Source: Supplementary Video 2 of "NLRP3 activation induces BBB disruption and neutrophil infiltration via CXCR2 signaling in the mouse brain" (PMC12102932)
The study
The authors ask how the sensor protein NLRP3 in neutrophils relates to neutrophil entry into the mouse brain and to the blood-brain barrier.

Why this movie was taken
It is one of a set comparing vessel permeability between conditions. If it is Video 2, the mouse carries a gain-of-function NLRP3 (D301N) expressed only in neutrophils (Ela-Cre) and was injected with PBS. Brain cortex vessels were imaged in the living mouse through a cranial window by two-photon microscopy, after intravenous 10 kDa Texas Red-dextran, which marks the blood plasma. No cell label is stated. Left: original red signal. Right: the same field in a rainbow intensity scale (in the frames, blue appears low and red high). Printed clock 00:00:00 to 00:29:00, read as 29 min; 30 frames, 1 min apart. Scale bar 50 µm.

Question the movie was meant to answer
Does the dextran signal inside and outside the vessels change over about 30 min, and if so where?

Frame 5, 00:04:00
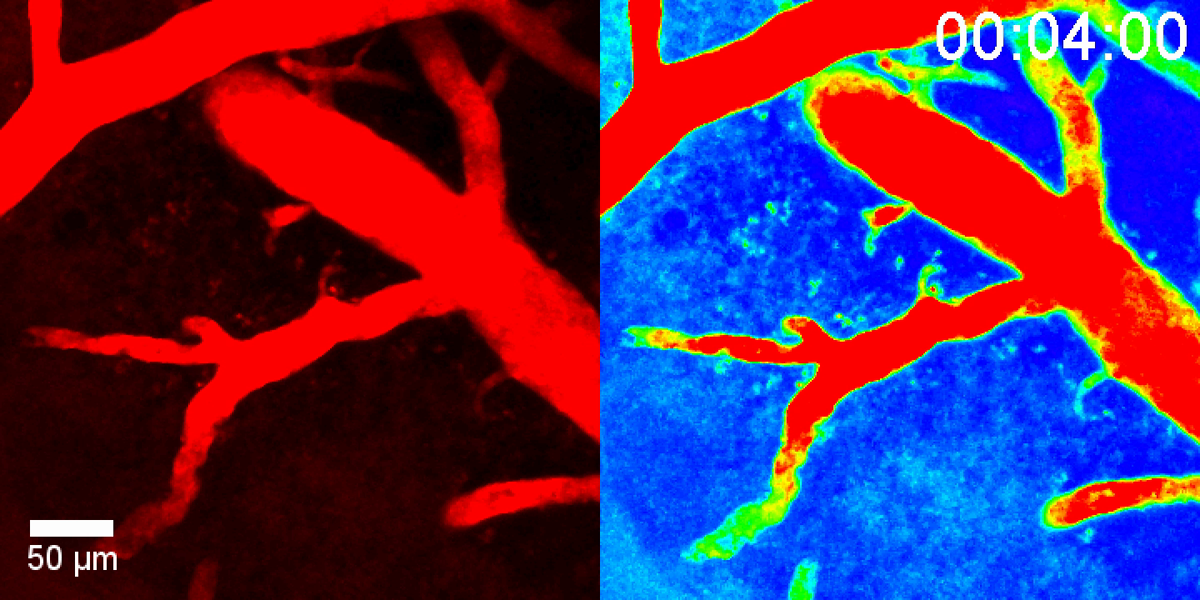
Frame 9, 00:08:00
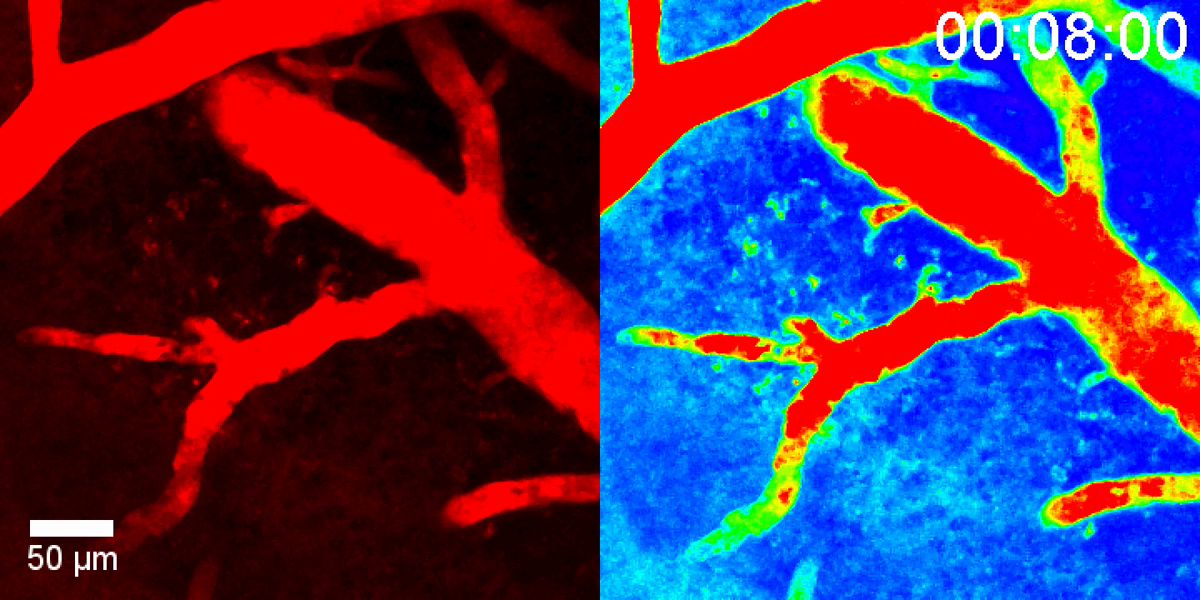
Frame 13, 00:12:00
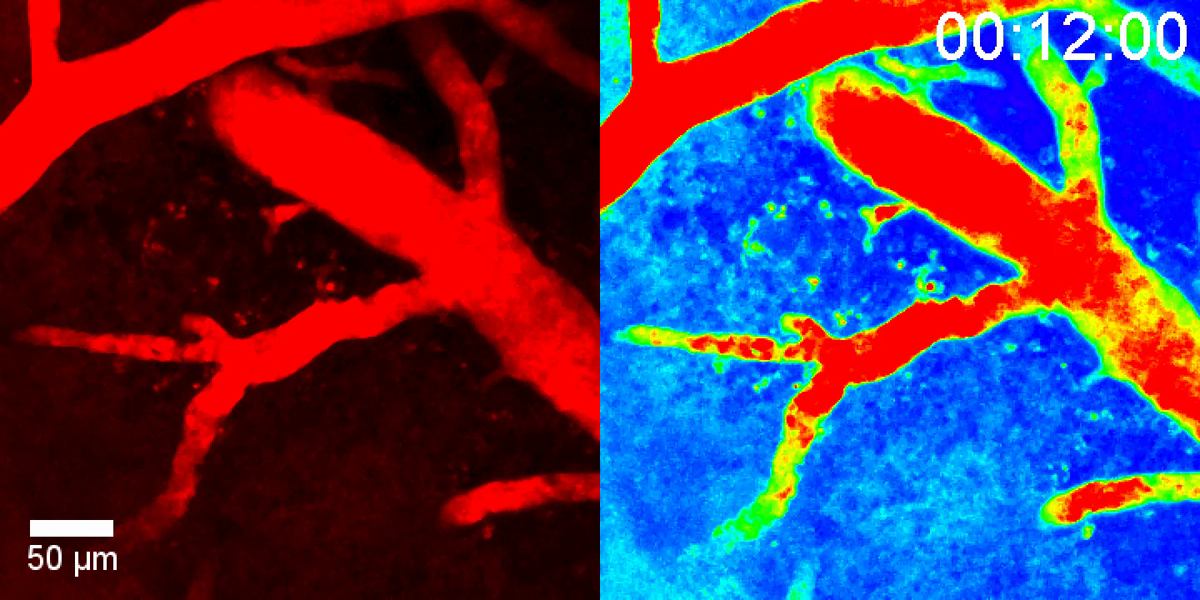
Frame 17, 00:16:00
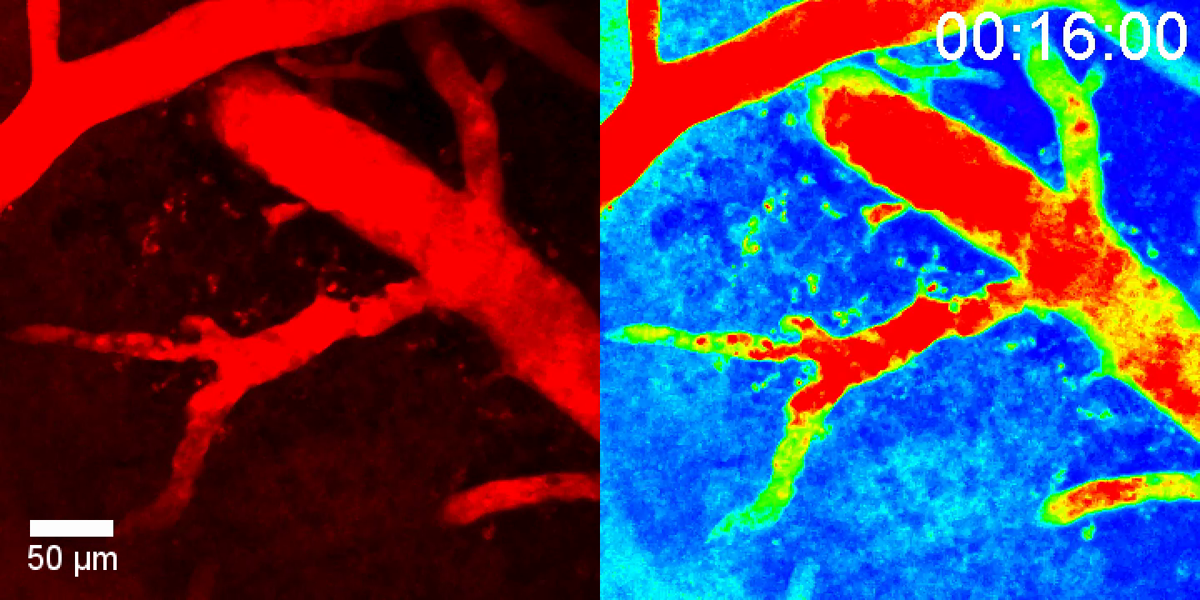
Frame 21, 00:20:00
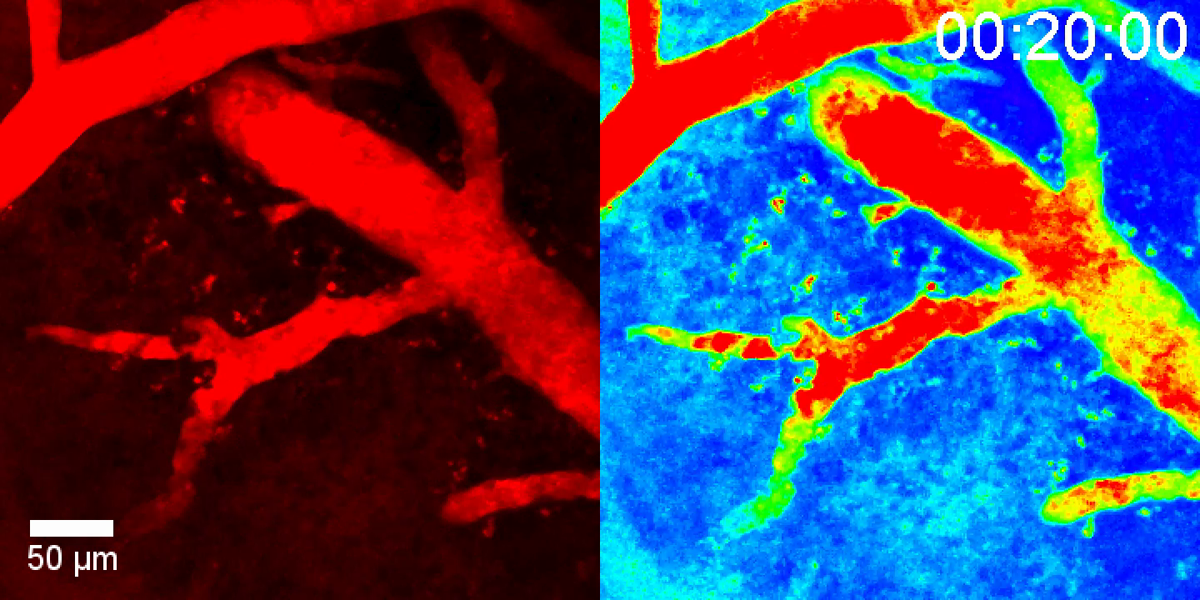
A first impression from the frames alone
Dextran-bright spots switch on at staggered times near the larger vessels while plasma dims. Seen: spots beside the small loop and between the vessels are visible within about 3-4 min. Those beside the side branch and along the trunk's far edge become clear only around 14-16 min. The cluster below the main branch becomes clear around 16-20 min. Once present they mostly stay in place and brighten to the end while the lumens dim. They are common near the larger vessels and the fork and sparse in the wider tissue below the main branch and at the lower left, although haze rises there too. Established: perivascular and meningeal macrophages take up extracellular macromolecules. Inference: stationary scavenger cells may be concentrating dextran, and staggered onset could report local differences in dextran arrival or in uptake capacity. A slow focal shift could also reveal spots one after another.

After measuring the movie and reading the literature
Dye gathers in fixed spots beside brain vessels
In one mouse, small fixed spots in the tissue near brain-surface vessels brighten with injected dye over half an hour while the blood dims, probably because resident scavenger cells swallow escaped dye, but neither the claimed staggered switch-on nor the closeness to vessels holds up as more than chance.

A small dye that leaves brain vessels can spread as haze or be caught by resident cells. This movie, the active-mutant field of Fig. 2B, shows haze and fixed bright spots.

First, what failed. The reader saw spots switch on at staggered times near larger vessels. My first test agreed, but its spots were chosen from the last frames, which favours late risers. With spots chosen from middle or all frames, the spread of half-rise times is within noise (SD 4.57 against a limit of 4.99; 4.53 against 4.94), and closeness to vessels is not significant when the pattern is shifted (p=0.30, 0.13). Onset does not follow distance, haze or region. Spots also share jumps at frames 27-29, so part of the change is not biological.

What stands is brightening. Of 49 middle-picked spots, 24 rise, none fall, and 45 are brighter at the end. Of 27 chosen at the start, only 13 are brighter in a tiny fixed box, but 23 are when a 5 µm neighbourhood is measured, median 7.9 to 19.7 against 1.0 to 1.2 at random sites. The difference fits dots that rearrange within a cell-sized area, as the close views show. Vessel signal falls meanwhile.

Other movies give partial support. Under CXCR2 antagonist, 21 of 37 middle-picked spots rise and 2 fall. In the LPS movie the automatic count fails, but of five usable clusters chosen on frame 1, two fill 3.6 and 5.3 times; three rise less than the surrounding haze. The control has almost no spots and no early one rises; in the DMSO mutant 0 of 8 rise, with heavy haze. Each is one animal.

The best explanation is uptake by sessile scavenger cells, probably border macrophages. Cell identity, endocytosis and route are untested: there is no label, pre-dye frame or z-stack. Focus change remains the main rival, since 3 of 27 early spots fall and a thin loop fades. Neutrophils are less likely, because the spots hardly move and occur where few interstitial neutrophils are reported.

The paper plots one leakage value and does not comment on spots in what I read, though its figures show them. Uptake of this kind is known: cell-sized tracer patches in living leptomeninges and 10 kDa dextran in border macrophages within 30 min. Only the minute-by-minute filling after blood-borne dye is left, a new case of a known kind. Practically, leakage regions that include such spots may mix leak with uptake; this is inference.

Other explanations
1. Focus shift revealing bright objects, as main cause: 0.12. For: 3 of 27 early-picked spots fall; the looser detector lost 7 of 51 early spots and gained 33 of 94; a thin loop near the trunk fades; edge sharpness falls from 0.185 to 0.154 for the upper vessel and 0.185 to 0.169 for the small one, modest change with fluctuation; shared steps. Against: gains exceed losses (24 to 0 middle-picked; 16 to 2 early-picked at 5 µm); early sites themselves gain 2.5-fold in 5 µm. Not excluded.
2. Dextran pooled in extracellular pockets: 0.08. For: a row of spots near the trunk. Against: spots rise as plasma falls and break into granules.
3. Neutrophils or microglia as uptake cell: 0.06. For: interstitial neutrophils in the mutant (Fig. 2A). Against: little movement; spots occur under CXCR2 antagonist, where Fig. 5B shows 0.72% against 13.7% neutrophils. Movement was not compared with a neutrophil track.
4. Autofluorescent granules as sole cause: 0.03. For: many spots are visible at frame 1 in MOESM10 and MOESM12. Against: brightening, assuming fixed laser settings.
5. Display or compression artefact: 0.01. For: compression changes texture between frames. Against: same places over 30 frames.

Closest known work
Nearest, PMC10511632 (opened, passages): two-photon imaging of mouse leptomeninges; after TRITC-BSA injection, 'patchy, cell-sized fluorescent signals' in the subarachnoid space, read as uptake by border macrophages. Same: live imaging, place, reading. Differs: another tracer with CSF-derived tracers discussed there; no single-spot time course in the passages read. It also shows 10 kDa dextran in blood passes through dura but is stopped at the arachnoid.
PMC12713129 (opened, passages; preprint): border macrophages take up 10 kDa dextran in 30 min assays, far more than microglia or monocyte-derived cells. Isolated cells.
PMC6989586 (opened, passages): 10 kDa dextran in PROX1+ LYVE1+ leptomeningeal cells 60 min after CSF infusion. Fixed tissue; alternative cell.
PMC9259669 (opened, passages): tracer-laden macrophages in periarterial spaces 30 min after CSF injection.
PMC13171100 (opened, passages): meningeal macrophage calcium with vessel dextran; no uptake found in the passages.
PMC10931628 (opened, word search): no match for macrophage or spots.
PMC5423774, PMC5457137: search openings only.
Left as new: only a minute-by-minute record of spot filling after blood-borne dye. Nine searches of titles and abstracts found none; that is a weak negative.

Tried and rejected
Staggered onset beyond noise: rejected after re-picking spots. Onset by vessel distance: rho 0.15, p=0.33; 0.14 and -0.15 re-picked. Onset by haze: rho -0.02. Enrichment near vessels: not significant with shifted patterns, p=0.30 and 0.13. In MOESM12 end-picked spots lie farther from vessels than tissue (20.2 against 14.3 µm), opposite to this movie. 'Nothing is lost' and '47 up, 0 down' as proof: withdrawn as selection bias. Looser detector caught capillary pieces; there, early-to-late counts fall in all four other movies (95 to 70, 84 to 67, 90 to 51, 116 to 80). Genotype comparison: rejected, one movie each.

